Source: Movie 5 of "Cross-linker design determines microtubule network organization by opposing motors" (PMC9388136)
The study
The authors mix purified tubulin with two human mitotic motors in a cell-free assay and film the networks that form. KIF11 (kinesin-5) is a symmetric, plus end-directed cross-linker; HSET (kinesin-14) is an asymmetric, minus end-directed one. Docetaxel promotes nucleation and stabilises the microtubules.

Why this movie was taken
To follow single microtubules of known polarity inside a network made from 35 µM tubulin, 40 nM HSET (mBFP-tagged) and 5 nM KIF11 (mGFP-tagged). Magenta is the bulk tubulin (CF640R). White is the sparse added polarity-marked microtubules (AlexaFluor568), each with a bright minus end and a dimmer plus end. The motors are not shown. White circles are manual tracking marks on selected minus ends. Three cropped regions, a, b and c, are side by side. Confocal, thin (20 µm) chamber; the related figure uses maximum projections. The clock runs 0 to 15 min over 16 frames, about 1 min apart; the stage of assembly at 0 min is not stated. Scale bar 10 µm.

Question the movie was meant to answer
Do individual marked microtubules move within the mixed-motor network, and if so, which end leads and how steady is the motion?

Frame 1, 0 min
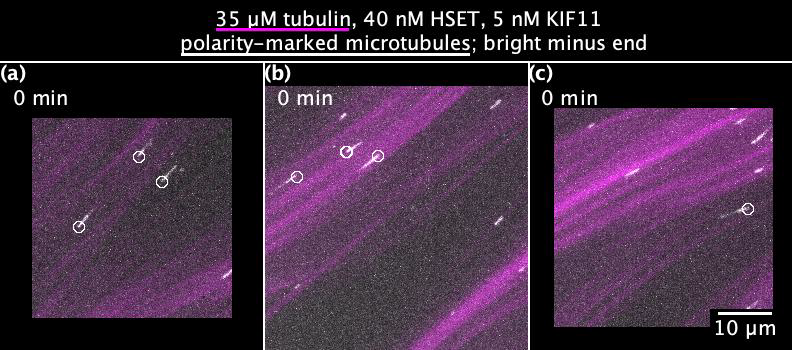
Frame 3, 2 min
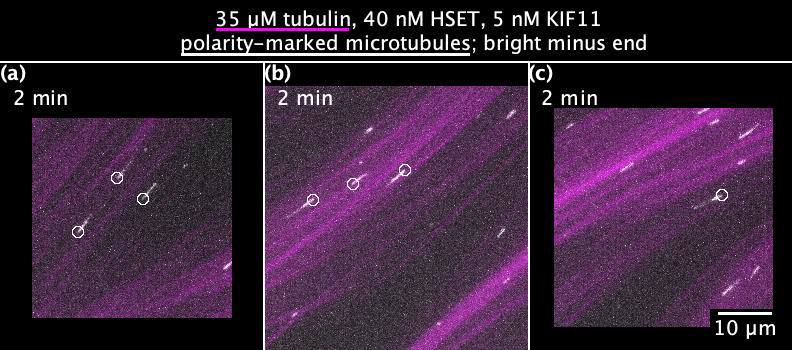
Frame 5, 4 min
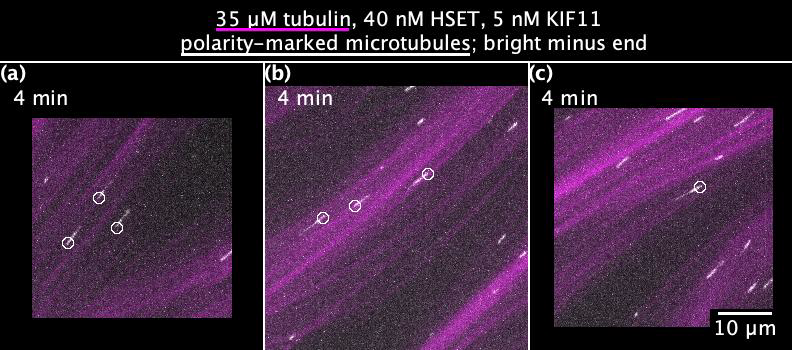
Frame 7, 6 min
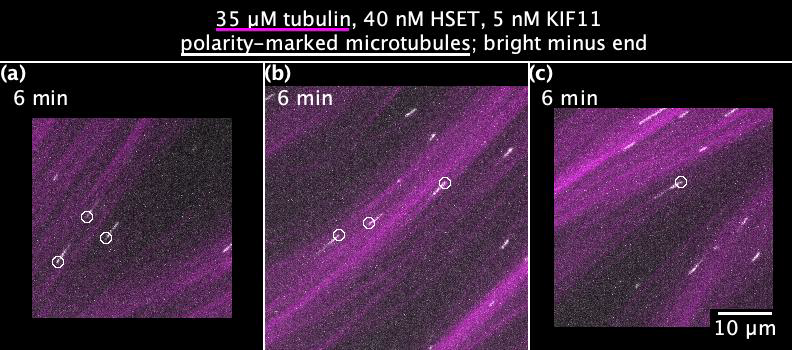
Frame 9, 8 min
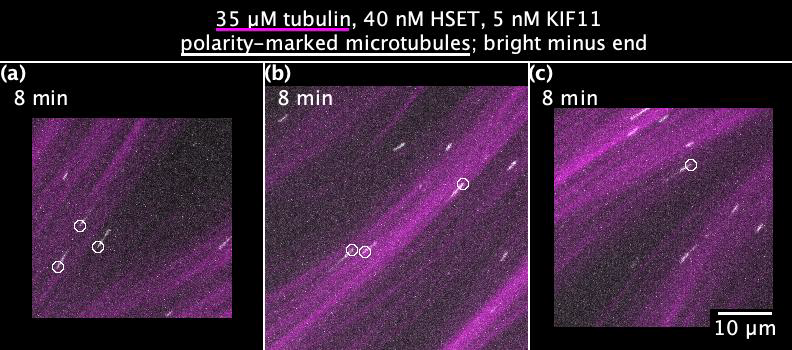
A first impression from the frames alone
The network may contract across the bundle axis while it extends along it. Seen: opposed filaments separate along the axis while the main bundle shifts sideways by far more than its neighbour. Untracked filaments between them also shift sideways. One near the main bundle shifts about 13 µm in 10 min, while one nearer the neighbour shifts only about 5-6 µm in 8 min. The gap ahead fills with tubulin haze and a dark gap opens behind. A marked filament in that rear gap shifts sideways about as fast as the bundle. Inference: the graded motion suggests that a sparse mesh or the fluid carries everything, rather than bundles zipping on contact. The system would then be extensile along microtubules and contractile across them, perhaps with KIF11 sliding and HSET or depletion-like bundling acting together.

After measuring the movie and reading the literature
Microtubule bundles draw together sideways before touching
In one filmed region of a two-motor microtubule network, a bundle and the sparse material beside it moved sideways towards a neighbouring bundle with a smooth speed gradient; lengthwise stretching was not shown, and sideways narrowing of such bundles is already published.

Two things must come first. The tests that would settle cause (beads, inhibited motors, depth) are absent from these movies. And the lengthwise half of the reader's idea did not hold up: of four pairs of circled filaments with the same polarity, one separates along the axis (panel b, 13.5 to 31.1 µm), while in panel a two pairs close and one does not change. Each filament also slides on its own, so pairs are weak gauges, but extension is not shown. Opposed filaments passing each other is antiparallel sliding only, and one of the two opposed pairs in b approaches for nine minutes before it separates.

The sideways half is real in panel b. All 12 of 12 tracked filaments shift the same way across the axis; the circled ones move 21-28 µm in 15 min, those near the neighbour only 1-2 µm in 5-8 min. In the first 5 min the sideways speed of nine filaments falls smoothly with position (-0.059 per min, permutation p 0.0004), and by the last 5 min the slope is gone (p 0.33). Bulk tubulin shows the same pattern without the filaments, and the main bundle narrows by about a third. The gap filaments and the neighbour move before contact, so uniform drift and zipping on contact do not explain the early pattern. Non-uniform flow and motion at different depths remain open.

In other movies I could test only the average transverse compression, not the gap gradient. With KIF11 alone it appears in 11 of 11 frame pairs, and with 40 nM HSET plus 5 nM KIF11 in 11 of 11; in the unbundled networks the sign is random, 6 of 11 and 5 of 11. So HSET is not required. It is not specific to extensile networks either: the contractile 100 nM HSET network is negative in 10 of 11. Bundle coarsening in general would fit. The estimator recovered synthetic strain and was insensitive to noise and contrast, though overall brightening biases it.

The best reading is therefore modest: bundle and sparse surroundings are coupled and drawn together sideways as the network coarsens. Whether this is net contraction or the partner of lengthening is undecided.

The source paper mentions merging of bundles and prints this region in Fig. 4D, but no sideways analysis was found in the text, Figs 1, 4 and 6, or Suppl. Fig. 2. Lateral narrowing with extension is published for kinesin-14 bundles (PMC11268426) and for kinesin-1/PEG networks (PMC8264947). What is left as new is the resolved gradient in the gap between two bundles, in one field.

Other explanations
(a) Volume-conserving strain: narrowing is just the partner of lengthening, with no separate contractile stress. About 25%. For: A-C separation (1 pair); published bundle rates. Against: 3 of 4 same-polarity pairs do not separate. Net 2D divergence in b is -0.05 to +0.06 /min with large errors, so undecided. Pairs are weak gauges because each filament also slides.
(b) Net condensation by cross-linkers or coarsening. About 40%. For: width falls with most of the signal kept; panel-a pairs do not separate; compression also in the contractile network. Against: projection and continuing polymerisation weaken the intensity argument. (a) and (b) are the two forms of the main explanation.
(c) Chamber flow or stage drift. Uniform drift is excluded in the early window (neighbour nearly still). Non-uniform passive flow is untested without beads; about 12%. Late motion, when all speeds converge, could include shared drift.
(d) Bundles at different depths passing each other, seen as a gradient in projection. Untested; about 15%. The smooth series of gap filaments argues against it.
(e) Rotation: the axis turns about 13 degrees, but velocity change along the axis is at most 0.012 /min against 0.068 across. Minor.
(f) Estimator artefact: synthetic -0.05 returned -0.051, zero returned -0.001; noise, contrast and translation gave 0 to -0.002, but 5% overall brightening gave +0.005 to +0.019. The measured mean change in the frame pairs checked was under 1%, so this is too small for the strong cases; the -0.0015 of the 5 nM HSET network is within possible bias.
(g) Zipping on contact: not supported in b, because motion precedes contact.

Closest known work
Nearest: PMC11268426 (opened, keyword passages): kinesin-14 bundles extend along their length (8.5e-4 /s, about 0.05 /min) and contract along their width (-2.5e-4 /s, about -0.015 /min) without PEG, N = 7. Same: lateral narrowing of sliding bundles. Differs: one motor, single bundles, extension actually measured. Left as new: only the smooth sideways gradient in the gap between two bundles before contact, in one field of a two-motor, depletant-free network.
PMC8264947 (opened, keyword passages): kinesin-1 with PEG; 'extensile stress along the nematic order and contractile in the perpendicular direction'; lateral contraction a robust feature, longitudinal expansion weak. Same as the reader's claim. Differs: depletant, kinesin-1, whole-network width.
PMC6198040 (opened): KIF11 nematic networks locally extensile; no sideways measure in the passages read.
PMC9835929 (opened): kinesin-4 networks contract or extend depending on composition.

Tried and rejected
Came out against: axial separation of same-polarity pairs, 1 of 4; compression as a mark of extensile networks, because 100 nM HSET is also negative in 10 of 11; persistence of the gradient, lost by 10-15 min. Inconclusive: axial gradients of untracked filaments (polarity unknown); the C-F gap closes from 24.0 to 5.4 µm and D-E reverses direction; panel-a sideways separations shrink in 2 pairs or 1, depending on the axis angle chosen. Dropped: time reversal as a bias test, since the estimator is symmetric by design. Not possible here: axial strain from bulk tubulin streaks, beads, inhibited motors, depth. Panels a and c have mostly negative transverse strain (13-15 of 15 intervals counted by sign), but no filament gradient was tested there. Simulation sm07 not analysed.

